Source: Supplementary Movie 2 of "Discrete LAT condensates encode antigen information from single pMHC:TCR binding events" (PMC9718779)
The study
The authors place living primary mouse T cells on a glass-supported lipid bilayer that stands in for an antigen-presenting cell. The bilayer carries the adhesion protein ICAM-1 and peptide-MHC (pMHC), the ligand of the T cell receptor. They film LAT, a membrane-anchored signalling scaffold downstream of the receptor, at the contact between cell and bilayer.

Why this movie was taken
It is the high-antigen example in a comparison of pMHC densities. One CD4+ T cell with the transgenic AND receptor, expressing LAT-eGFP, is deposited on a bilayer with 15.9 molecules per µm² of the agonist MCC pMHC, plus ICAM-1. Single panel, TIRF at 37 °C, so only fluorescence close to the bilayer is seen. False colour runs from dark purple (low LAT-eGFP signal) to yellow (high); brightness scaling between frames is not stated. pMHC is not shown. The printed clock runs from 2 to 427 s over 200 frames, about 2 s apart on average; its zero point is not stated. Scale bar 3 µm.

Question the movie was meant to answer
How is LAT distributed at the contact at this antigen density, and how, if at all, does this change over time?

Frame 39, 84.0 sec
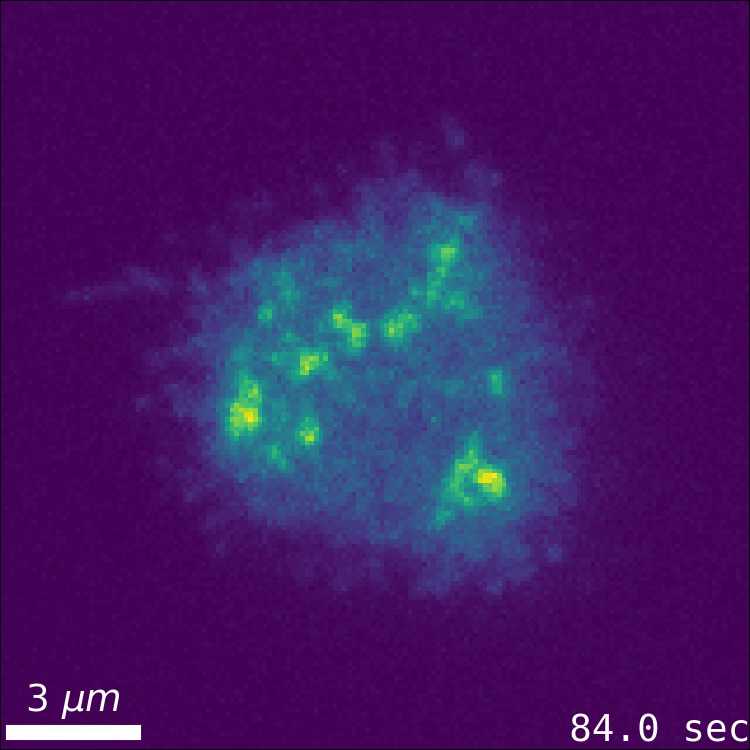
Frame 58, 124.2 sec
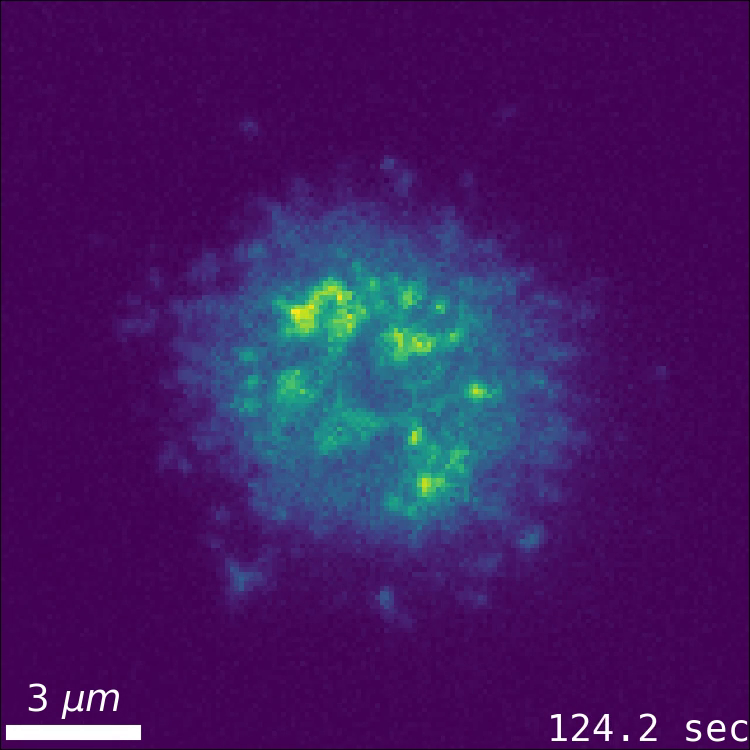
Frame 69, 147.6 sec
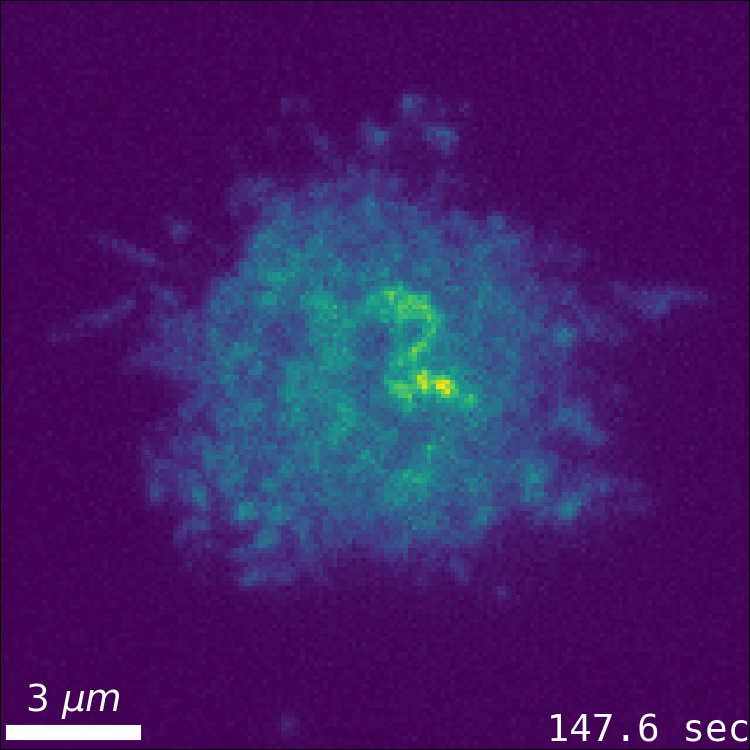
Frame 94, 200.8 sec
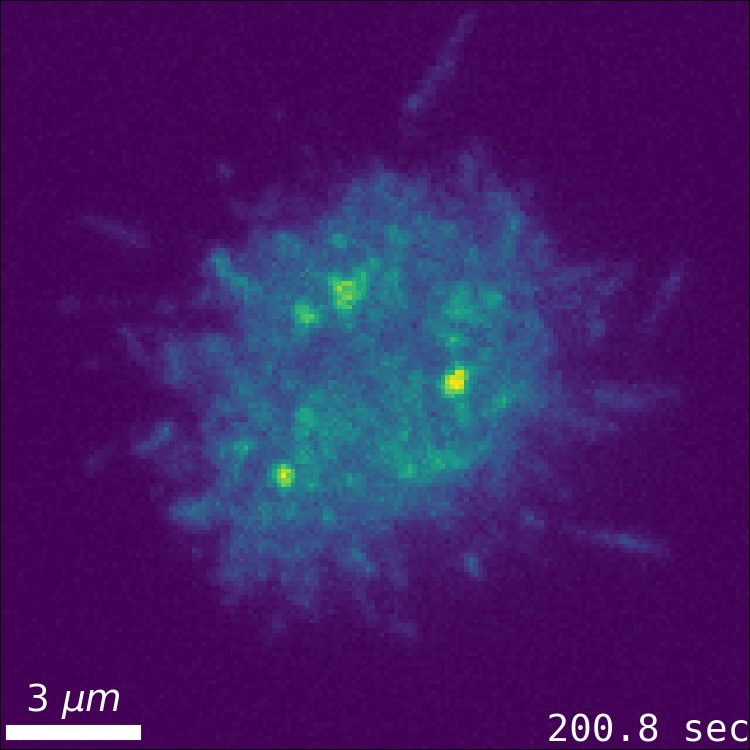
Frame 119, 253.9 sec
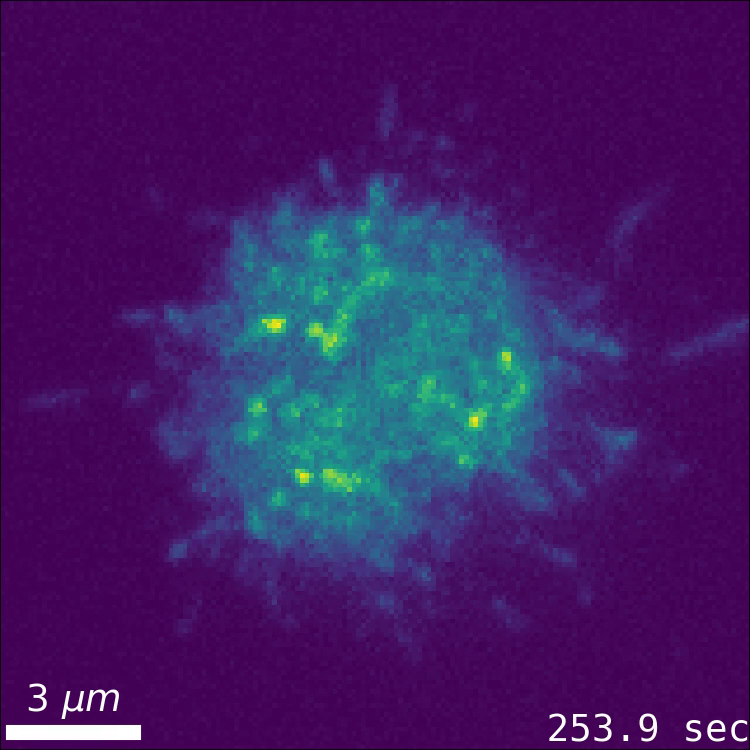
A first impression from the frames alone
LAT assemblies of different shape keep re-forming at one address for about 70 s. Seen: the brightest LAT is the ribbon's end at 147.6 s, a bar at 158 s, beads with a spot at 171 s, a short angled line at 184 s and a compact spot at 194 to 220 s. In the sampled frames all of these lie within about 1 µm of the same bilayer position, most within about 0.5 µm. The earlier notes describe them as separate events of breaking and re-forming. Established: phosphorylated LAT is crosslinked by Grb2 and SOS and can disperse when dephosphorylated. Inference: the condensate turns over while something beneath it persists and re-seeds it, such as a trapped group of engaged receptors, an adhesion site or an actin structure. LAT lifetime and site lifetime would then be different quantities. A recurring membrane fold is the main rival.

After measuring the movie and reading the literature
LAT patch persists and drifts, not re-forms
A bright patch of the signalling protein LAT that seemed, in stills 10-12 s apart, to vanish and re-form at one place is, in every frame of this one cell, an unbroken signal: one cluster drifts inward and fades while a second brightens just outside it and drifts inward in turn.

The decisive tests of a persistent seed - labelled receptor, actin or membrane at the site - cannot be run on this movie. The test that can, return to a site after darkness, did not support it, but has low power.

T cells gather the scaffold LAT into small condensates at engaged receptors, and these drift towards the middle of the contact. From stills 10-12 s apart, the first reader saw five shapes at one position and proposed that condensates dissolve and are re-seeded by something lasting beneath.

The position is real: bright LAT lies within 0.5 µm of it in 35 of 35 frames, and it is the only address in the movie filled for a whole 35-frame window. The shapes are real too. What is not seen is re-forming. There are no dark intervals, and the component overlaps itself from frame to frame except at frames 81-82. There, two peaks coexist in all seven frames 77-83: the inner fades while the outer, 0.7-1.3 µm away, brightens. Nor is the address fixed: tracks drift from x 10.96 to 9.51 µm and then from 10.48 to 9.70 µm, as do most longer tracks here (79% of 39 inward). The count is one hand-over at one site in one cell. Because the valley between the peaks is shallow until frame 80, a single rearranging assembly remains possible.

Is the hand-over more than chance? Births after a dark gap were 11 of 82 against 7.4 expected (p 0.12), and 14 against 13.0 at longer gaps. Movies 3 and 7 showed no excess by that criterion. Against my reading, births beside a fading assembly were 11 of 72 against 6.5 (p 0.05), and the looser re-birth test gave an excess at 0.3 µm. Births beside any live or just-ended assembly were not enriched (11 of 72 against 9.6). These are uncorrected, and splitting or broken tracks would produce the same lean. Six injected re-forming sites were detected in only one of four variants, so a modest local memory is neither shown nor excluded.

The source paper supplies an ordinary account: at this density LAT is a superposition of unsynchronised nucleations; condensates exchange molecules, last about 30 s on average with a tail past 100 s, and move inward. Its three productive single-receptor traces each show one rise and fall. It raises local memory only upstream, as successive bindings before one condensate. Edge formation and inward transport are also described elsewhere.

Seen: persistence, drift, two coexisting peaks. Inferred: two separate condensates. Untested: their cause, and a membrane fold. The persistent re-seeding site is unsupported; the finding mainly warns against sparse frame sampling.

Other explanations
1. One assembly throughout, its material shifting outward along a bar, about 13%. For: shallow valley at f77-80 (0.73-0.89). Against: peaks separate fully by f83 (0.13).
2. Persistent re-seeding site, about 10%. For: most persistent address in the movie; births near fading tracks 11/72 vs 6.5, p 0.05; 6/72 vs 3.4 on the outer side, p 0.13; tracks of 5 or more points show re-births within 0.3 µm 0.134 vs 0.047, p<0.005. Against: 0 dark intervals; assemblies move 0.8-1.45 µm in bilayer coordinates; with a dark gap required, 11/82 vs 7.4 (p 0.12) at 20 frames and 14/82 vs 13.0 (p 0.43) at 35. Power is low: 6 injected re-forming sites gave 19/98 vs 12.7 (p 0.04) at 20 frames but 25/98 vs 21.7 (p 0.21) at 35.
3. Membrane fold or TIRF height, about 4%: needs a membrane dye or RICM, neither in the movie; 2.4-3.5-fold contrast does not exclude it.
4. VAMP7 vesicle delivery, about 1%: reported for some LAT features after 30 s; a micron-long bar is unlike a vesicle (inference).
Display scaling can change which spot is brightest, but cannot create the patch.

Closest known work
Nearest, opened: PMC9718779 (source). Same movie; lifetime, inward transport, LAT exchange and superposed nucleation cover what is seen. Left over: only the description of this one hand-over.
PMC6624021 (opened, keyword passages): LAT condensates form at the synapse edge and move radially with actin; same inward drift, but Jurkat on OKT3 and no return-to-site analysis in the passages read.
PMC4923147 (review, opened, keyword passages): TCR microclusters are continuously generated at the edge and move inward; same succession, no LAT address.
Abstract openings only: PMC6336795, PMC5964120, PMC3989030.

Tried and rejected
Against my reading or inconclusive: (a) site is the only address filled for whole windows; (b) births near fading tracks, p 0.05-0.13 in 4 variants; (c) 0.3 µm re-birth excess without a dark requirement, p<0.005, also 0.8 µm p 0.035, and cell coordinates at 0.5 µm p 0.04, explicable by broken tracks but not proved so; (d) Movie 7, 35 frames, no dark requirement: 5/33 vs 1.9, p 0.04; with it 3/33 vs 1.3, p 0.14. All uncorrected. The positive control was detected in 1 of 4 variants, so null results are weak. Births near any live or just-ended track: no excess in 4 variants, p 0.32-0.49.
Rejected: first tracker was seeded wrongly, replaced in a check. Movie 7 read from its red channel only. Times use about 2.13 s per frame. Cannot be run here: pMHC, actin or membrane-dye comparison.

